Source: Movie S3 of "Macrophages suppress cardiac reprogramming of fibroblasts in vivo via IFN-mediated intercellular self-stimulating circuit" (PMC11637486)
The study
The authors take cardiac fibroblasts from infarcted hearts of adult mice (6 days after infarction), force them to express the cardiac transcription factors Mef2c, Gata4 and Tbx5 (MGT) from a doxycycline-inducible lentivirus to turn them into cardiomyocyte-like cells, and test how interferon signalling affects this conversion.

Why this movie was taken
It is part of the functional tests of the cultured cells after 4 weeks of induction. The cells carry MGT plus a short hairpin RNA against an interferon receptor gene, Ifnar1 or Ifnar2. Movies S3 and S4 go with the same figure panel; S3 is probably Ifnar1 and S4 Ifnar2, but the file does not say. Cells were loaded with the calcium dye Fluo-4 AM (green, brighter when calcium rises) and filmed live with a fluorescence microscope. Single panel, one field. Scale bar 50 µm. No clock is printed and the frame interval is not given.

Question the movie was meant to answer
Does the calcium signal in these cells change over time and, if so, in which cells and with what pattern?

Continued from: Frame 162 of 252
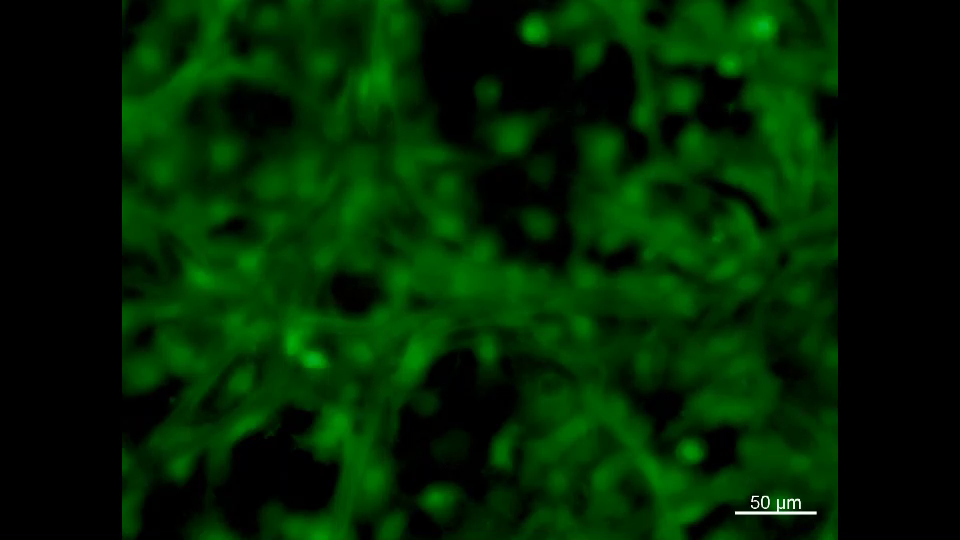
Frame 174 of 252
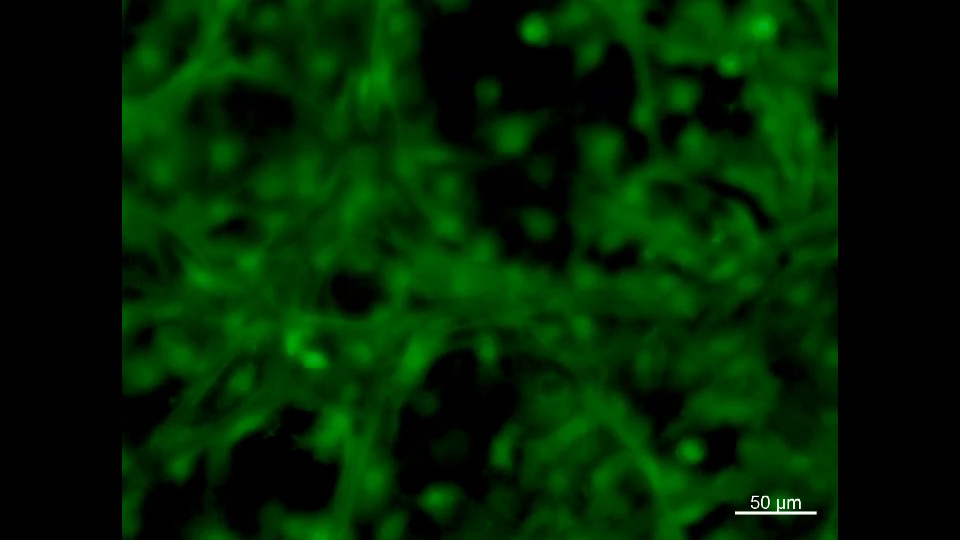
Calcium passes its peak in one cell as it rises in another. The strap at the right margin falls at frame 163, and in that same image the cell above the curved cleft brightens, then recovers at frame 169, 24 frames after its previous recovery. This event is clear but well under half the size of its first. The two cells are separated by quiet cells, so the handover is probably chance rather than a wave.

If bleaching alone shrank the transient, the cell's resting Fluo-4 should shrink to match, yet it has stayed nearly level while the field dimmed. Smaller releases on a slightly raised resting level would also fit.

A tiny bright speck among the cells just inside the curved cleft persists without flickering. A calcium spark should vanish within a fraction of a second, so this is more probably dye trapped in an organelle, or debris. Frames 169–174 show no clear rise anywhere.

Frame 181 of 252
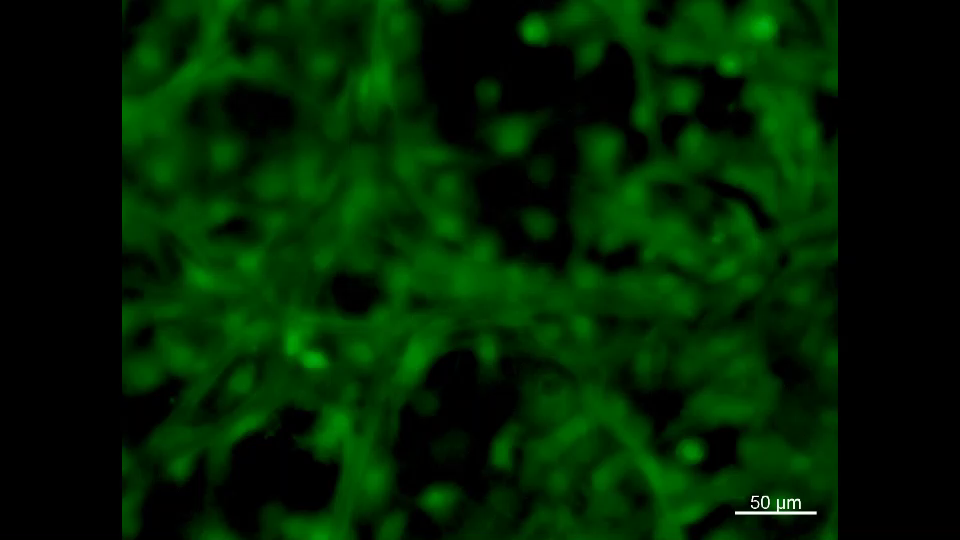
The sheet is almost quiet. The spindle cell near the lower central gap shows a faint rise in frames 175–180, a few percent of its signal and confined to its own outline, and is level again at frame 181. Its position and earlier events make a small calcium transient likely, although so weak a rise could not be recognised in a cell without that history.

No other cell clearly fires, and the bright pair, the strap-like cells beside the large lower gap and the rounded cell beside the lower right gap keep their position. The cells sampled here amount to only a few camera images, because each is held for six frames, so beats between images remain possible.

Fine texture changes across many cells together at frame 181 without a rise in any of them, which fits video encoding rather than calcium moving within cells.

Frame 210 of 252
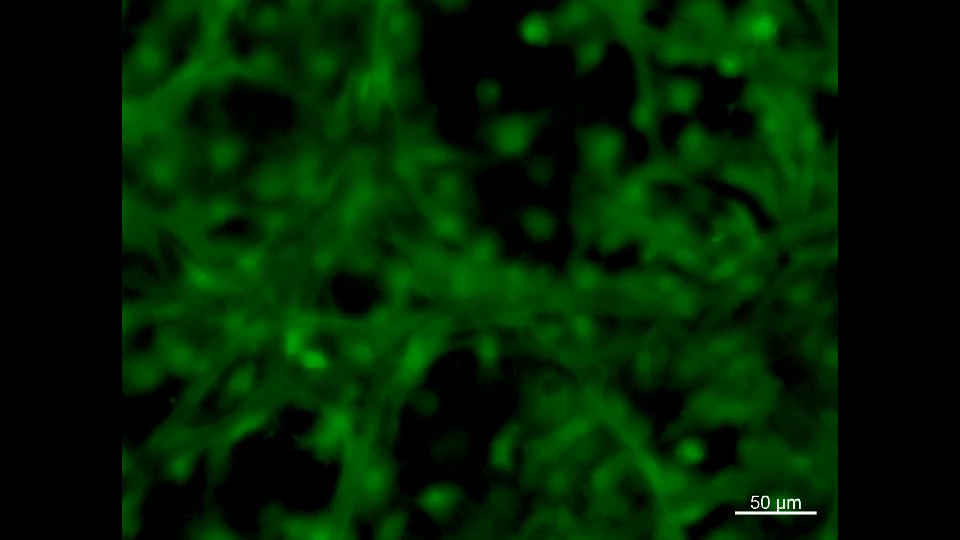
Two cells still show calcium transients, now widely spaced. The strap at the right margin brightens in frames 187–192, 30 frames after its last event, and its outer end stays raised until frame 198. The cell above the curved cleft rises weakly in frames 193–198, also 30 frames after its previous event, and recovers at frame 199. From then to frame 210 no cell clearly rises.

The activity has narrowed: the broad cell below the narrow cell and the narrow strap beside the lower right rounded cell, which fired early, have been silent for many images. Light exposure, dye loss or a genuine run-down of release could each produce this decline, and dye loss alone is less convincing because these cells still have plenty of resting Fluo-4 signal.

The bright pair and the rounded cells dim slightly with the rest of the sheet and show no transient. More than four fifths of the recording has passed without a travelling wave or visible shortening.

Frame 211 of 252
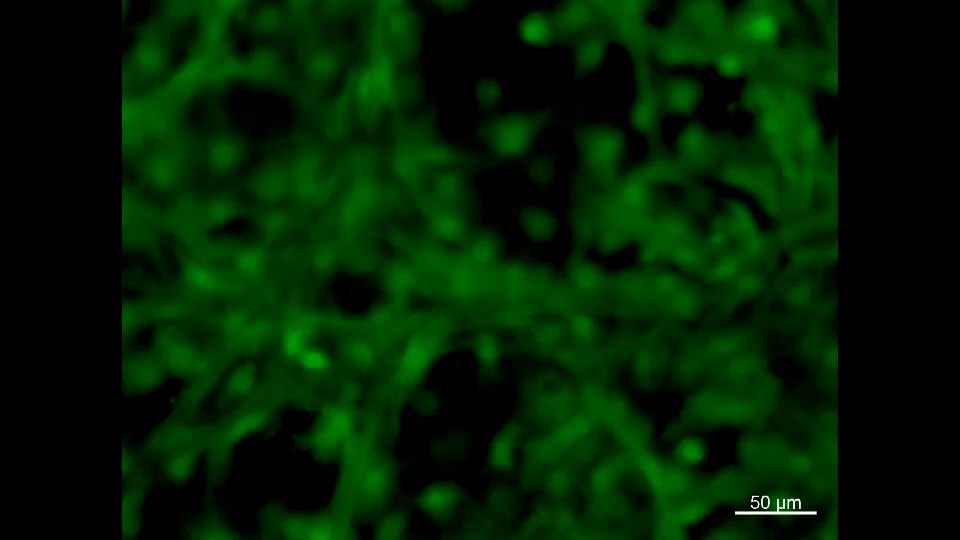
A calcium transient begins in this single frame step. The long strap at the right margin brightens from its inner part to its outer end at frame 211, while the sheet around it darkens slightly, so the rise belongs to that cell and not to the display. It comes 24 frames, or four camera images, after the strap's last event began, and shows that this cell can still release and clear calcium late in the recording.

Fine texture changes over many cells at the same step, as it did thirty frames earlier. That spacing and its spread over silent cells fit a periodic video refresh; the strap's rise differs in filling one cell and lifting its overall brightness.

No other cell rises, and the bright pair and the rounded cell beside the lower right gap show no transient.

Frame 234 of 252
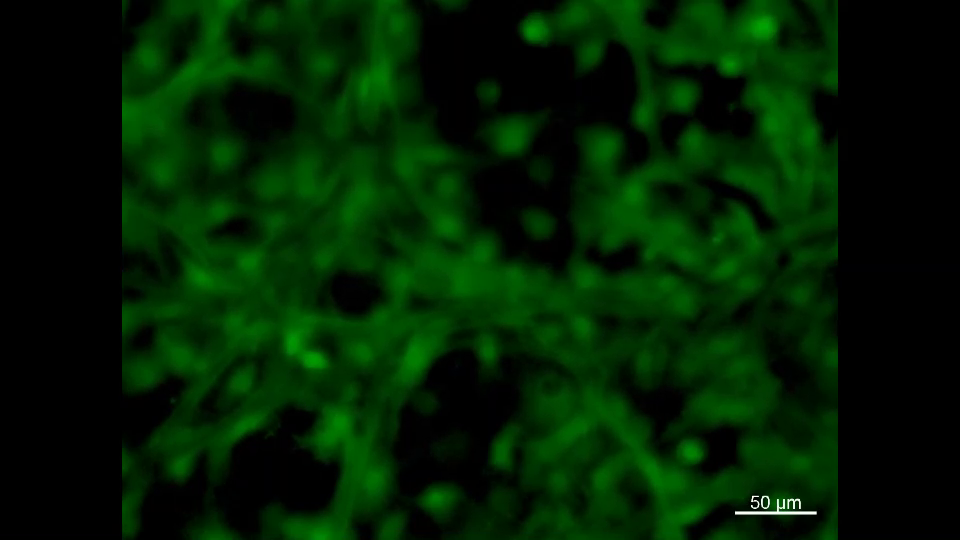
The strap at the right margin completes its transient, returning to its earlier level at frame 217 after one camera image. Afterwards the sheet is nearly silent: only the thin strand between the narrow cell and the upper edge brightens faintly in frames 229–234, too little to call with confidence although the same strand rose earlier.

The narrow cell itself keeps a faint streak. It has lost about half of its excess over its surroundings since the start, quickly at first and then slowly, with no step up. The bright pair has followed a similar but gentler course. A long, smooth decay of this kind fits bleaching, dye loss or slow calcium decline better than the falling phase of a transient, which in the firing cells is over within an image or two.

With over nine tenths of the recording gone, rhythmic calcium activity belongs to a few cells and is becoming rarer.

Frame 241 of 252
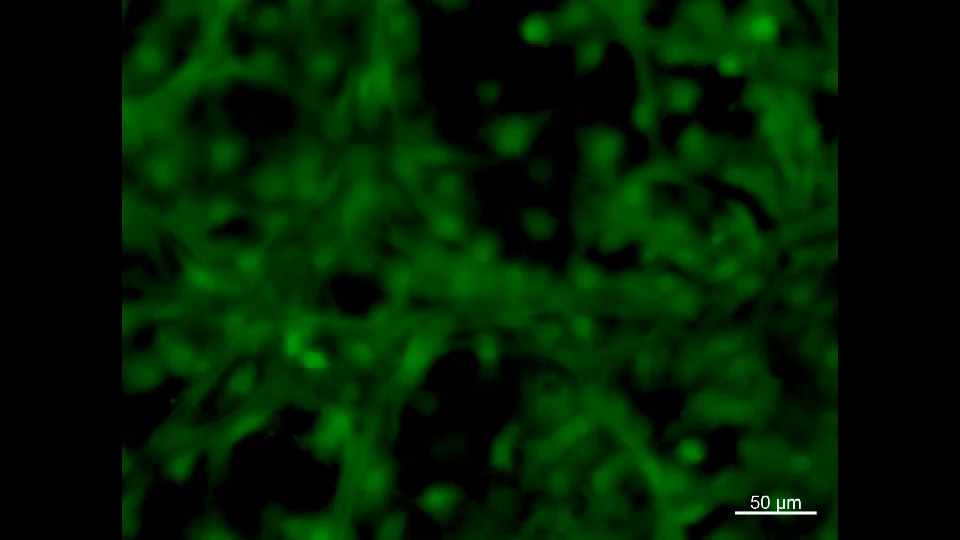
The cells are quiet over this short interval. No cell shows a clear Fluo-4 rise, the thin strand near the upper edge settles back from its faint brightening, and nothing passes between neighbours. The strap at the right margin and the cell above the curved cleft, the most persistent firing cells, both stay near their resting level.

Because each camera image is held for six frames, this stretch contains only two images. Pauses of several images have separated recent events in both cells, so silence here is expected and does not mean that they have stopped.

Fine texture changes across the sheet at frame 241, thirty frames after the change at frame 211 and sixty after frame 181, with no cell brightening. That fixed spacing makes a video-encoding refresh almost certain and a cellular rhythm very unlikely.

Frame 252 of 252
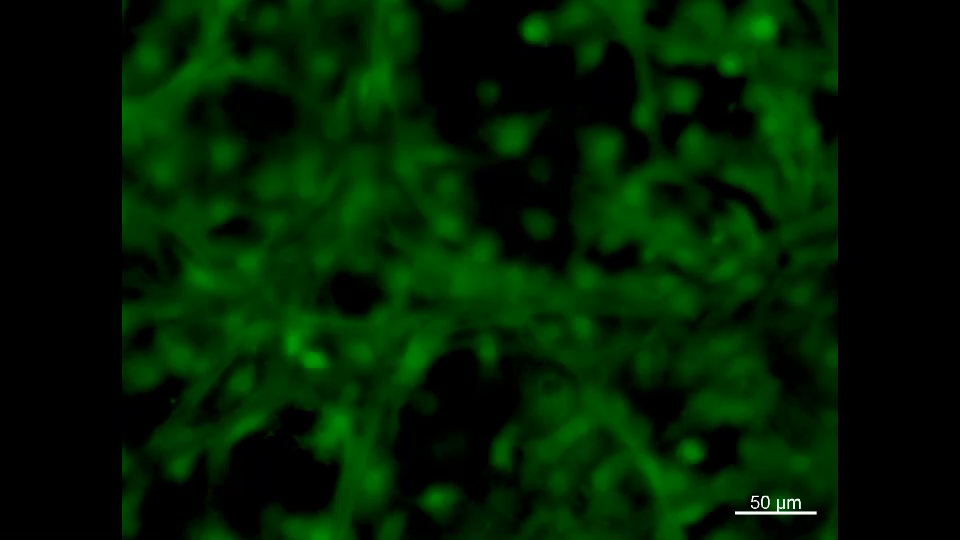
The sheet ends the recording almost quiet. The cell above the curved cleft may brighten by a few percent in the last camera image, within its own outline, but the movie stops before any recovery. No other cell clearly rises, nothing spreads between neighbours and none visibly shortens. The bright pair and the rounded cells end dimmer than they began, without a transient of their own.

Across the movie, calcium signalling was confined to a small set of scattered cells: the strap at the right margin, the cell above the curved cleft, the spindle cell and several others rose and recovered, some repeatedly. Most events lasted one image, and they were largest and most frequent in roughly the first third.

These are spontaneous, cell-autonomous-looking transients, as partly reprogrammed cardiomyocyte-like cells might produce. Fibroblast-type oscillation remains possible, since neither the upstroke nor a cardiac marker is resolved. With no control culture here, the effect of lowering the interferon receptor cannot be judged.

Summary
Fibroblasts forced to express Mef2c, Gata4 and Tbx5 may acquire parts of the cardiac calcium cycle: voltage-gated entry, sarcoplasmic reticulum release through ryanodine receptors, then removal by SERCA and exchangers. The hairpin should dampen type I interferon signalling, but the movie shows neither the conversion nor that effect directly.

A small set of scattered cells in the crowded sheet fired spontaneous calcium transients. A strap at the right margin rose at frames 31, 49, 67 and 85, then less regularly until frame 211. A cell above the curved cleft rose near frames 19, 43, 67–73, 121, 139 and 163, and weakly at 193. A spindle cell beside the lower central gap rose at 13, 37, 67 and 97, then faintly. A narrow strap fired at 25, 55 and 85, and a broad cell below the narrow upper cell fired once, at 31. A few others fired weakly. Most cells stayed flat, and no cell visibly shortened.

Each camera image is held for six frames, so the 252 frames contain only 42 images. Most transients occupied one image, so their upstroke and decay are not resolved. Whole-field steps at frames 13, 49, 61, 67, 73, 91 and 103 were probably black-level shifts, over a slow shared dimming. The bright pair and several rounded cells dimmed smoothly without firing. The frame interval is unknown, so these times are frame numbers only.

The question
Yes, the calcium signal changes over time. At least six cells, scattered across the sheet, show brief rises of up to about a quarter of their displayed signal, followed by recovery. Several repeat, at spacings of roughly three to five images early on, and each cell largely keeps its own timing. Some shared an image, notably frames 31–36 and 67–72, but no travelling wave was seen. Events became smaller and rarer after about frame 100.

This is evidence of spontaneous calcium cycling in a minority of cells. In other work, cells reprogrammed with related factor sets show spontaneous calcium oscillation (PMC6800441), but cardiac stromal cells can oscillate too, through store-operated entry and IP3 receptors (PMC9652790). The movie therefore cannot say that the firing cells are cardiomyocyte-like, nor what the receptor knockdown did.

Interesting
1. Transients shrank in the cells that fired most, while their resting Fluo-4 held up or fell little. Smaller store release, rising resting calcium or phototoxic stress could explain this better than bleaching alone. Confidence is moderate for the shrinkage, low for the cause. Lower light, a ratiometric dye and a caffeine pulse at the start and end would test it.

2. The strap at the right margin and a faint cell roughly 180 µm away rose in the same images four times (frames 31, 49, 67 and 85), then fell out of step. They may be linked through intervening cells, or be two oscillators with similar periods. Confidence in coupling is low. Faster imaging and a gap-junction blocker would separate these.

3. Firing cells did not visibly move. They may have calcium cycling without organised sarcomeres, or be oscillating myofibroblasts. Confidence is low for identity. Fast imaging with field stimulation, ryanodine or an IP3-receptor blocker, then troponin T, sarcomeric α-actinin and α-smooth muscle actin staining of the same field, would tell.

4. The bright pair, rounded cells and the narrow cell near the upper edge decayed smoothly throughout. They may be dye-rich, stressed or simply thick, or immune cells carried over from the infarct. Confidence is low. Viability dye and CD45 staining would help.

